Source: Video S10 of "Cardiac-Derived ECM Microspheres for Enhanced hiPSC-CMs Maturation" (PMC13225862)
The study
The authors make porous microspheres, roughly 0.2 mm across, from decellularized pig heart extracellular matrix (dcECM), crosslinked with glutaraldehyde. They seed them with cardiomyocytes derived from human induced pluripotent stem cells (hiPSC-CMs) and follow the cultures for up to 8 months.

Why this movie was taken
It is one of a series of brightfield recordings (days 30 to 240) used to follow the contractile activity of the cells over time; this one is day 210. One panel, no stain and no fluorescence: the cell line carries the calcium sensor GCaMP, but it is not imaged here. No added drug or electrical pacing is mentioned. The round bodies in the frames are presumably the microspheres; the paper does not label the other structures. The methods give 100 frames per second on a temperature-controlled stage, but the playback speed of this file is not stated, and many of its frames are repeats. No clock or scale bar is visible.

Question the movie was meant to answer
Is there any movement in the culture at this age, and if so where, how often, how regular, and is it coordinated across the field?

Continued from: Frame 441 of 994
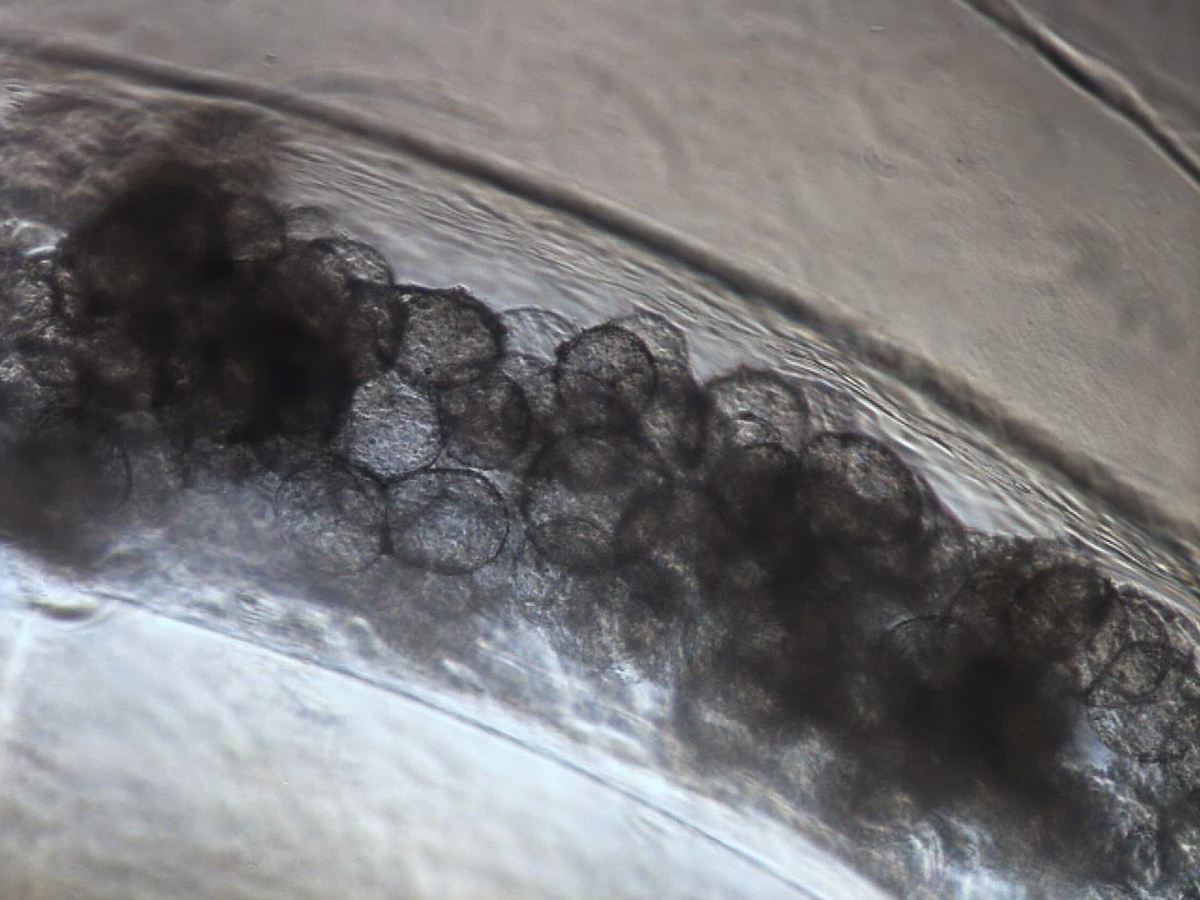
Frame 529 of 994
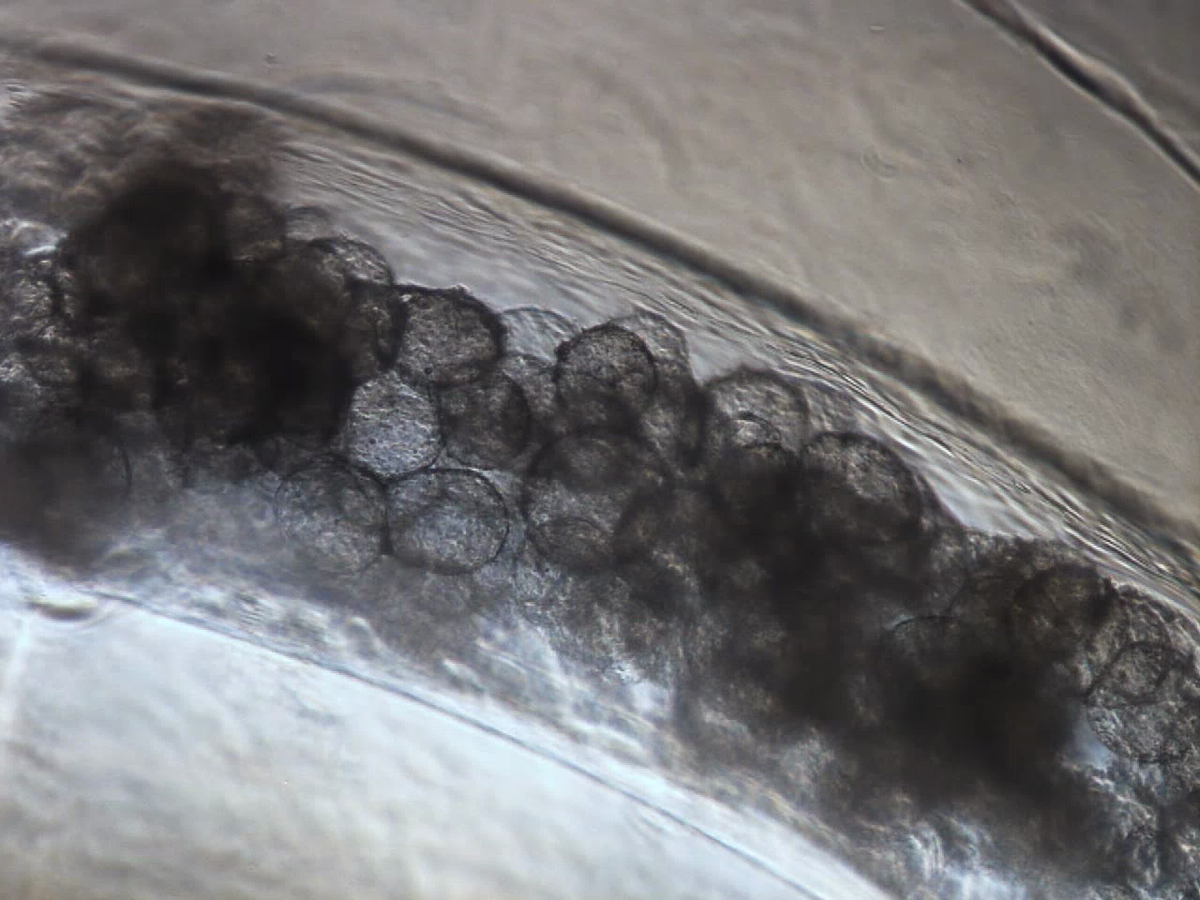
The tissue stays at rest, with no second contraction. Spheres from the transparent middle to the right-hand dense mass keep their contacts and outlines through frame 529, and the looser material along the concave side and the streaked convex margin also hold their shape, with differences no larger than flicker.

The spheres still lie where they did before the first twitch, so a contracture left over from that beat is unlikely. The cardiomyocytes that twitched are probably in a long diastole, perhaps because pacemaking is slow or excitation often fails to spread; neither voltage nor calcium is visible to tell which.

This rest has now lasted about three times as long as the twitch itself, and about as long as the quiet stretch before it. Frequent beating as strong as that twitch is ruled out over this stretch, but very brief or weak contractions could be missed, and regularity and coupling remain unknown.

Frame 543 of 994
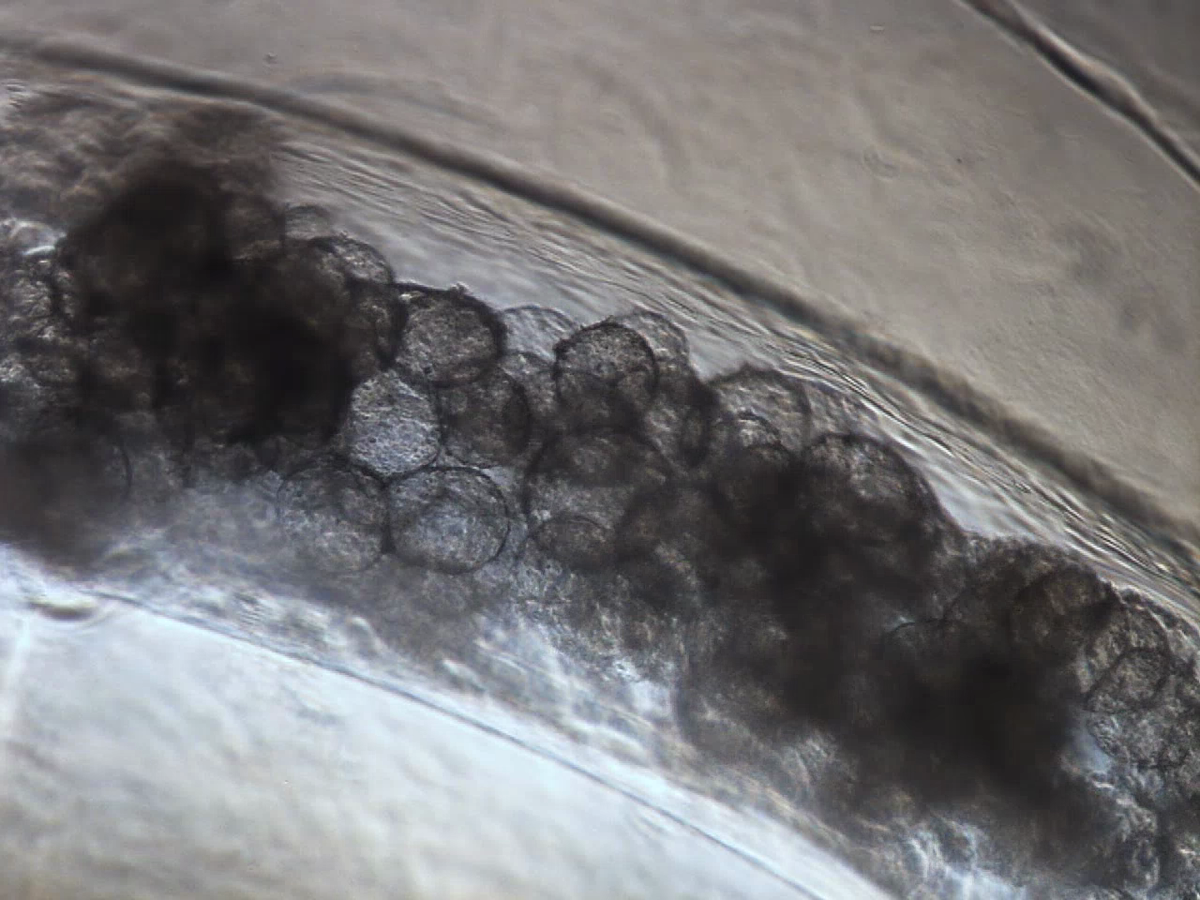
The tissue contracts a second time, again from the right end. At frame 535 the right-end spheres have jumped toward the concave side by about half a tenth of a diameter. Spheres on the left flank of the right-hand dense mass move only about three hundredths along the strip toward that end, the middle spheres swing by a similar amount toward the convex side, and those beside the far-left mass move about a hundredth. The far-left mass hardly moves and the streaked margin is still, so whole-field drift is excluded. The picture then holds this early stage through frame 543.

Place, direction and sequence match the start of the first twitch, suggesting that the same cardiomyocytes near or beyond the right end fired again, with calcium release driving sarcomere shortening. Excitability and contractile function have therefore recovered between beats. The opposite sideways swings of the middle and the right end suggest that the strip bends or rotates around the dense mass as the pull begins.

Onset-to-onset spacing is about 290 to 300 frames, but one interval cannot establish regularity, and the unknown playback speed prevents a rate. The graded movement fits passive pulling through matrix, so coupling to the left-hand cluster remains unproven.

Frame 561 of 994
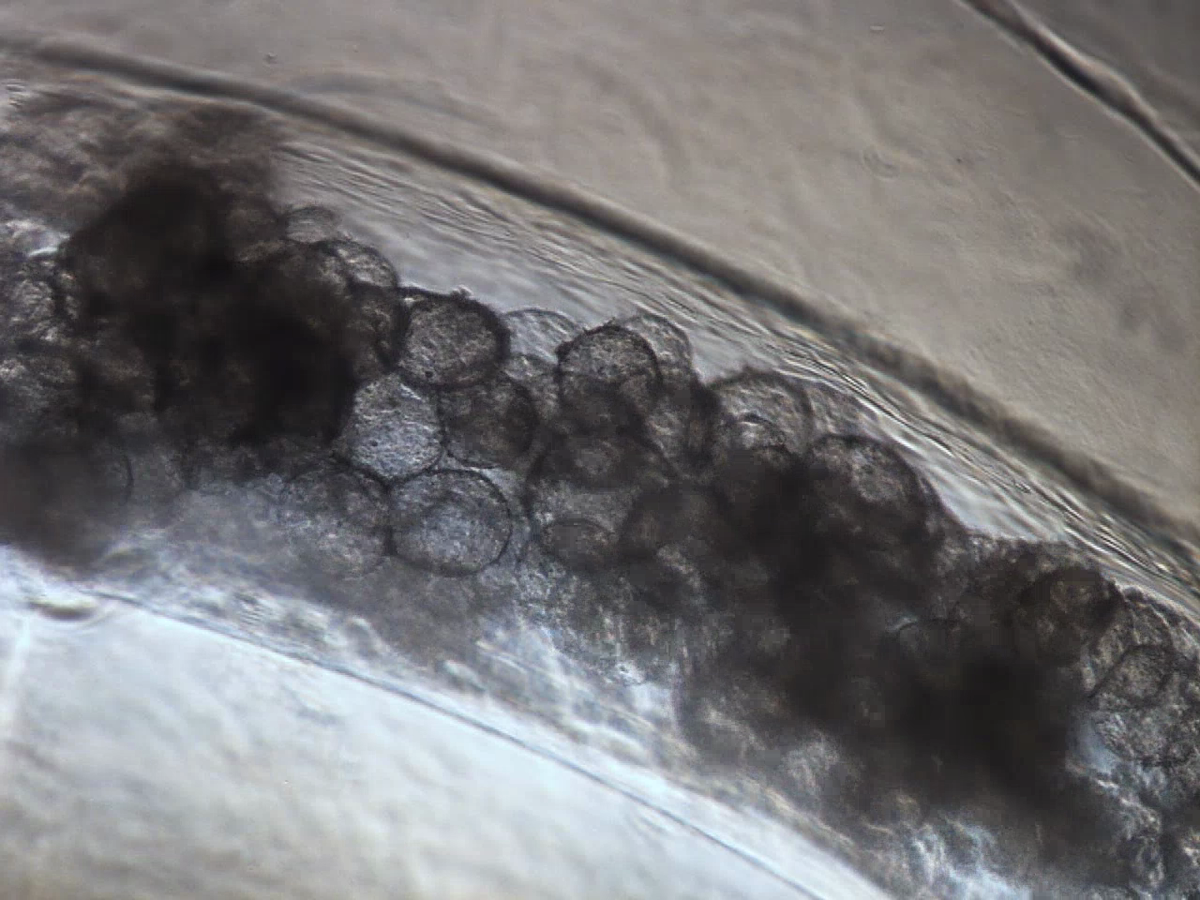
The tissue reaches its strongest contraction and then begins to relax. At frame 549 spheres from the left flank of the right-hand dense mass to the right end stand about eight hundredths of a diameter from rest, toward the strip's right end; the transparent spheres beside the far-left mass have moved about half as much or less, and the far-left mass about two hundredths. By frame 561 the middle and right-hand spheres have already given back more than a third of this, while the far-left mass still holds its full displacement. The convex margin stays fixed, so stage drift is excluded.

Spheres on both sides of the right-hand mass move toward the same end, so shortening inside that mass alone cannot explain the pull; the main source probably lies near or beyond the right end, with the left part of the strip stretched behind it. Peak displacement matches the first beat closely, so the cells deliver a repeatable force.

Cross-bridges are probably starting to detach as calcium falls. The lag of the far-left mass fits load passing through viscoelastic matrix, but late excitation there would look similar, so coupling is unproven.

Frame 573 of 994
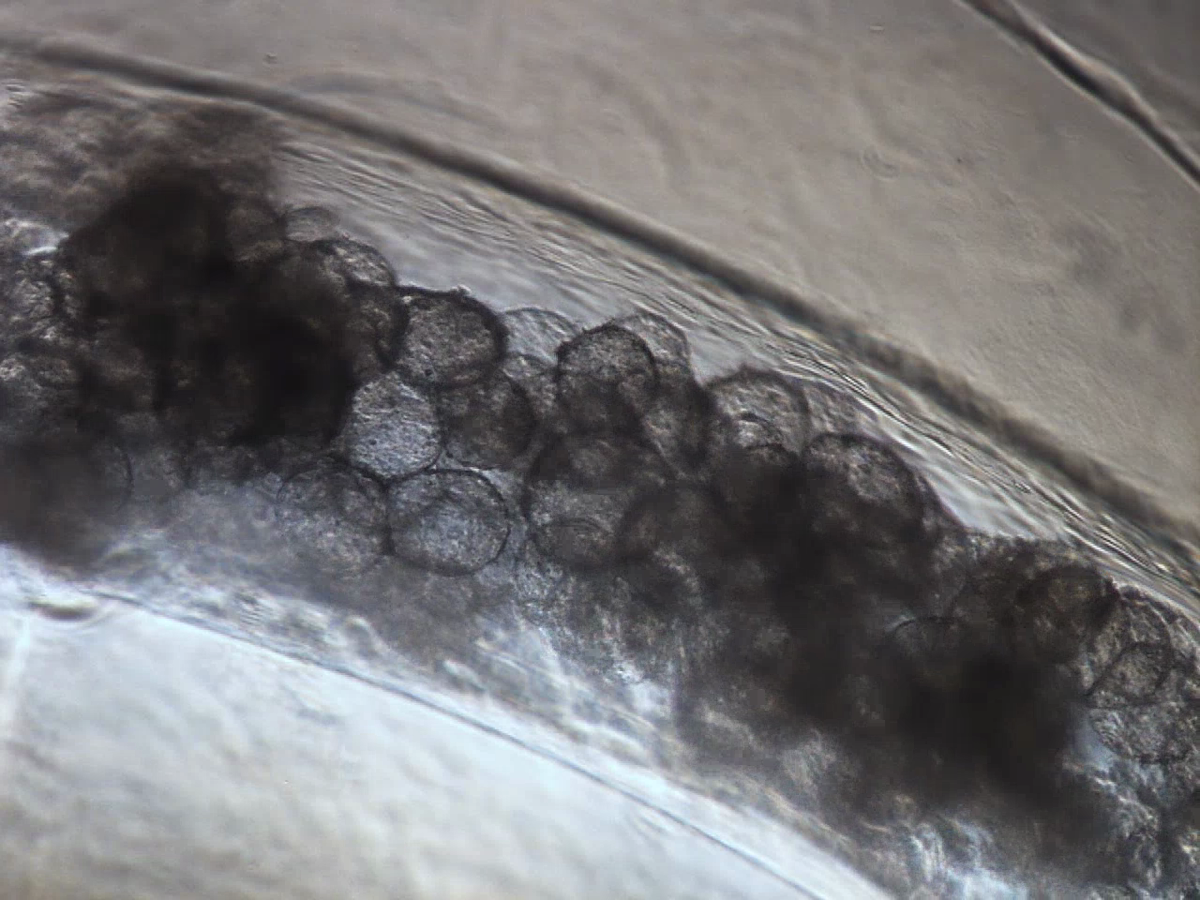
The tissue relaxes steeply from its second contraction. At frame 573 microspheres from the middle of the strip to beyond the right-hand dense mass move back by about three to four hundredths of a diameter, against the earlier pull, so that only about a fifth to a quarter of the peak displacement remains. The spheres beside the far-left mass keep about a third of theirs, and the far-left mass, which moved last, now also starts back. The convex margin stays fixed.

The smooth continuation from the first recoil step makes a new pull from the left unnecessary. Calcium is probably being cleared and cross-bridges detaching, while the stretched matrix drives the return.

The strip recovers from right to left, as it was loaded, which again suggests that the main pull lies near or beyond the right end and that the left-hand spheres follow through the matrix. Movement this broad shows mechanical connection; electrical coupling remains unproven.

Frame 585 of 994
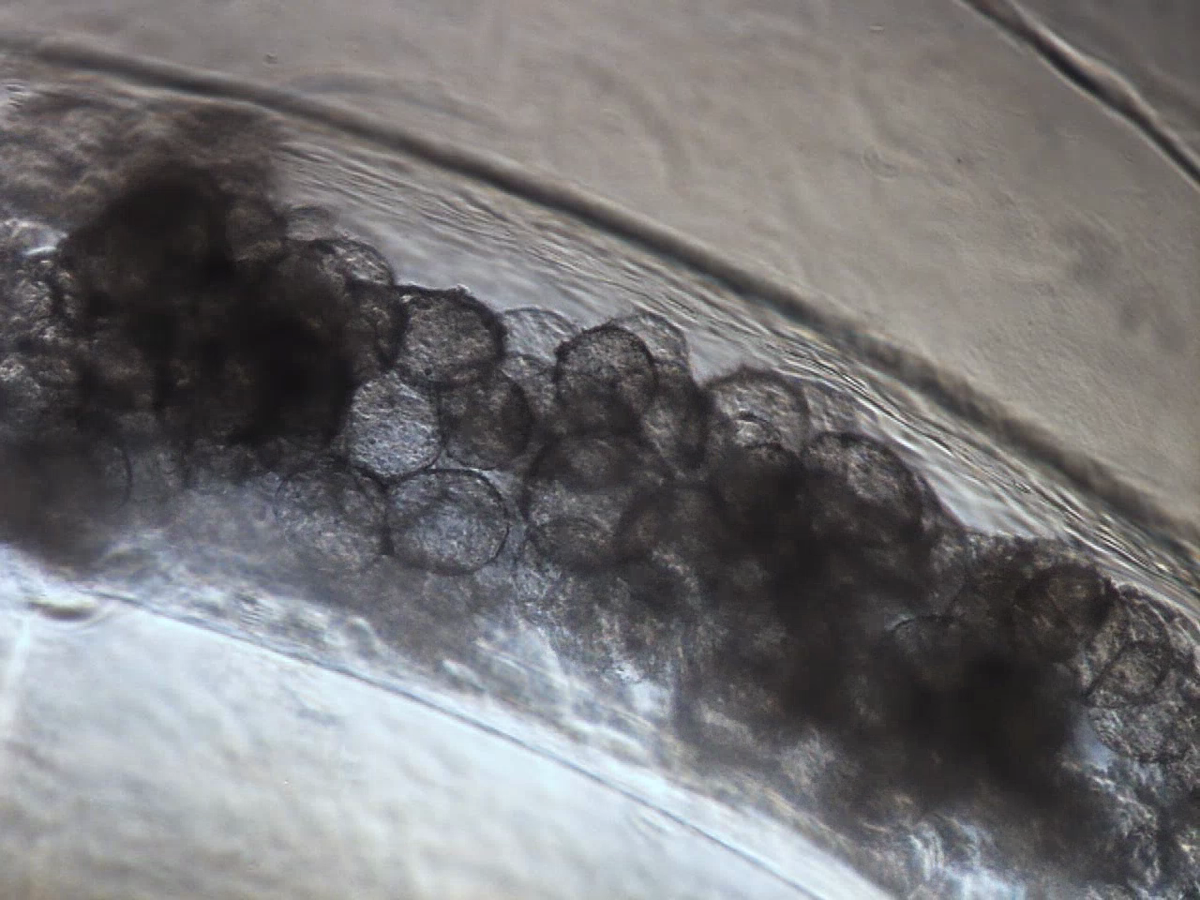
The tissue almost completes its relaxation from the second contraction. At frame 585 the microspheres, from those beside the far-left mass to those beyond the right-hand dense mass, slip back a further one or two hundredths of a diameter and come to lie within a hundredth of their resting positions, while the convex margin stays fixed. The far-left mass, last to move, is also the last to return.

Continued motion in the same direction confirms one relaxation. Calcium is probably nearly cleared and most cross-bridges detached, while the viscoelastic matrix may set the pace of the last part; neither calcium nor force is visible to say which.

Shortening took about two dozen frames at most and recovery about twice that in both beats. A relaxation longer than the shortening is ordinary for a cardiac twitch, so it does not by itself point to impaired calcium removal. The step-like appearance comes from the picture refreshing only about every 12 frames. Both flanks of the right-hand mass still move together, showing mechanical connection but not electrical coupling.

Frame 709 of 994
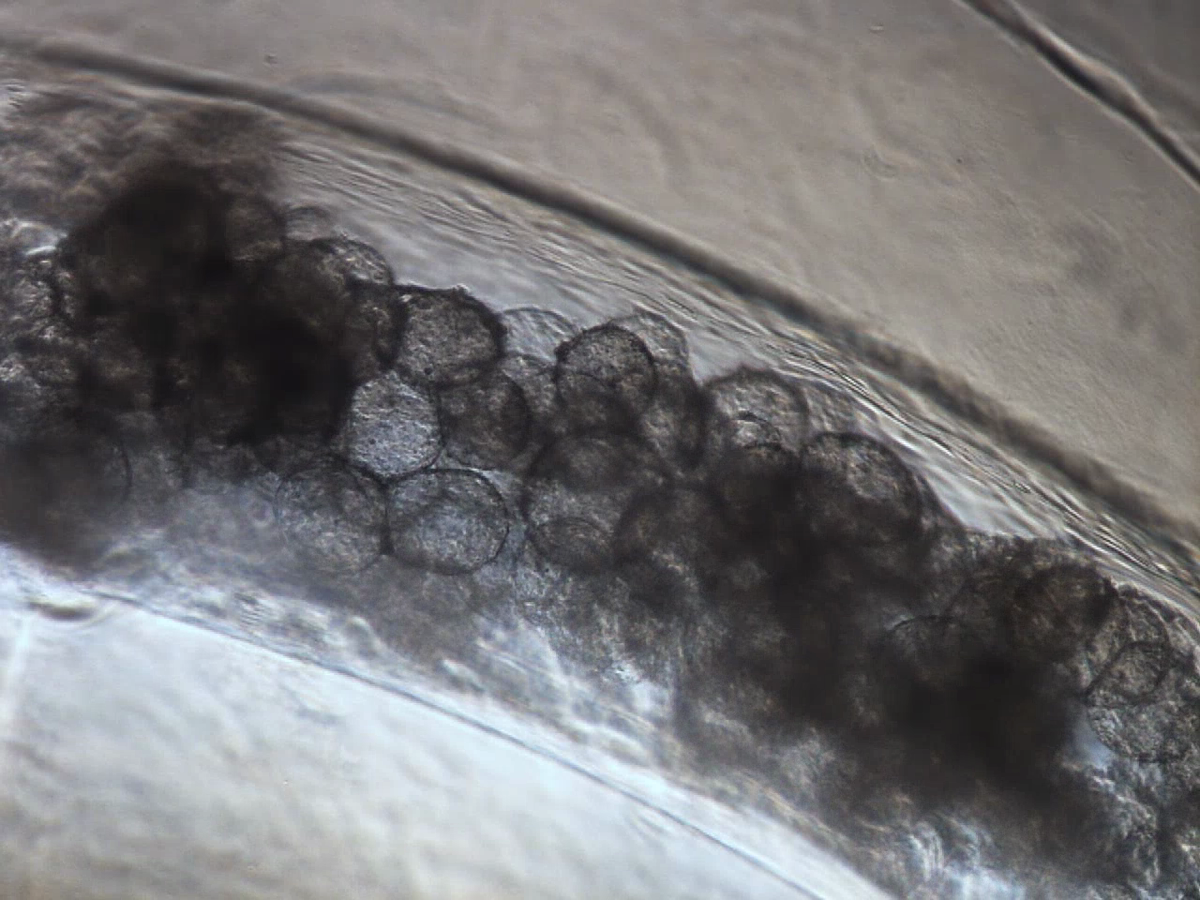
The tissue finishes relaxing from its second contraction and then rests. The last return, by less than a hundredth of a diameter and spread along the whole strip, is over by about frame 606. From then to frame 709 the overlapping spheres keep their contacts and outlines, as do the loose material on the concave side and the convex margin.

Both beats therefore follow a similar course, with abrupt shortening that starts at the right end and a longer recovery ending about 50 to 70 frames after onset. This repeatability suggests that the same cells and elastic load are involved each time, with calcium removal and viscoelastic matrix probably both shaping the recoil, and it argues against slippage or tearing.

The cardiomyocytes are now probably in diastole, awaiting the next spontaneous depolarization. Another beat of this kind would have been seen, though a very brief or weak twitch could be missed. If the rhythm is regular, the next onset should come near frame 830; electrical coupling remains untested.

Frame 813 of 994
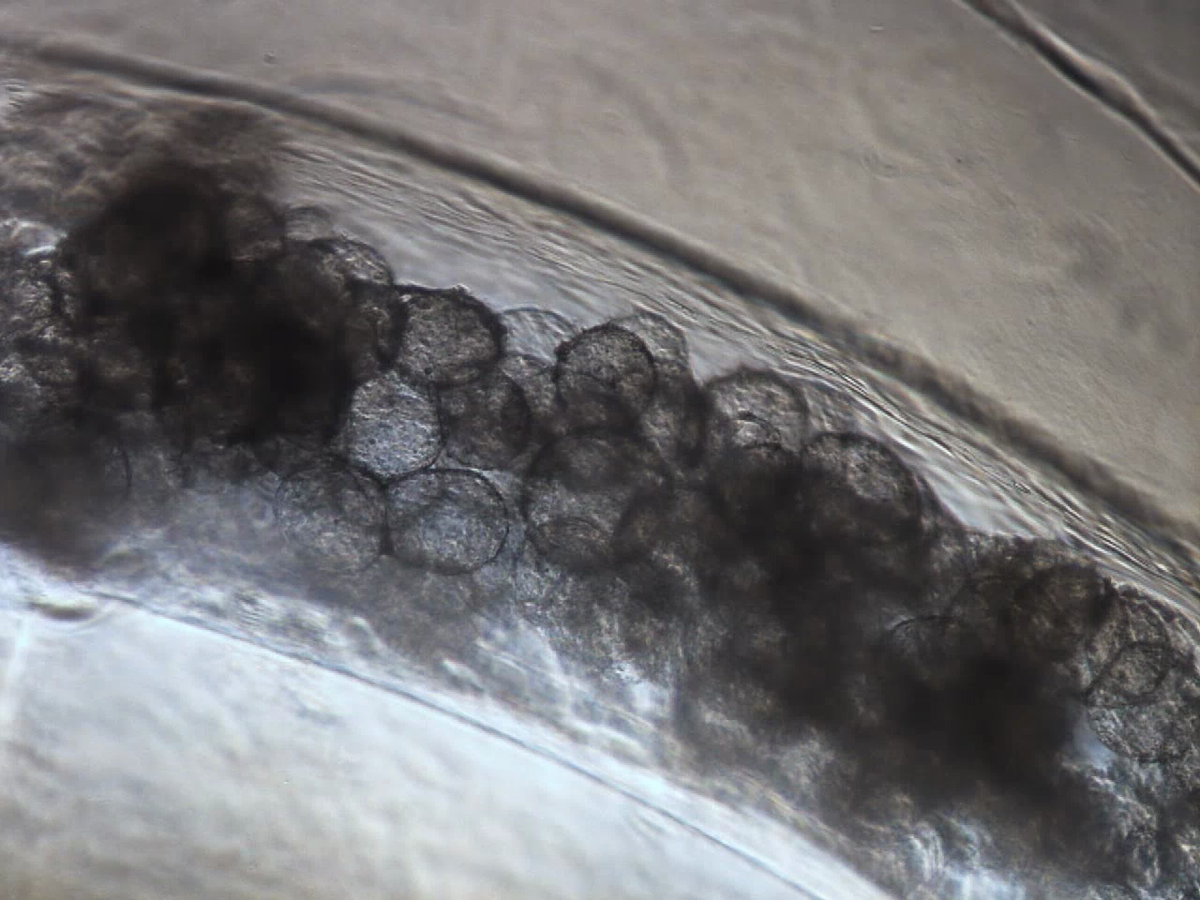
The tissue stays in diastole, with no third contraction. From the spheres beside the far-left mass to those beyond the right-hand dense mass, contacts and outlines hold through frame 813, and the loose concave-side material and convex margin differ only by flicker. Both earlier beats displaced spheres for about 50 to 70 frames, and the picture refreshes about every 12, so a similar beat would have been caught; a weak or very brief one might not.

The far-left cluster also makes no movement of its own between the larger beats. Either its cardiomyocytes follow the same pacemaker, or they are quiescent or too weak to move the spheres; stillness cannot separate these.

The absence of creep suggests the matrix has returned to a stable resting length. A regular rhythm predicts an onset between about frames 814 and 838, so this pause is compatible with regularity but does not yet test it.

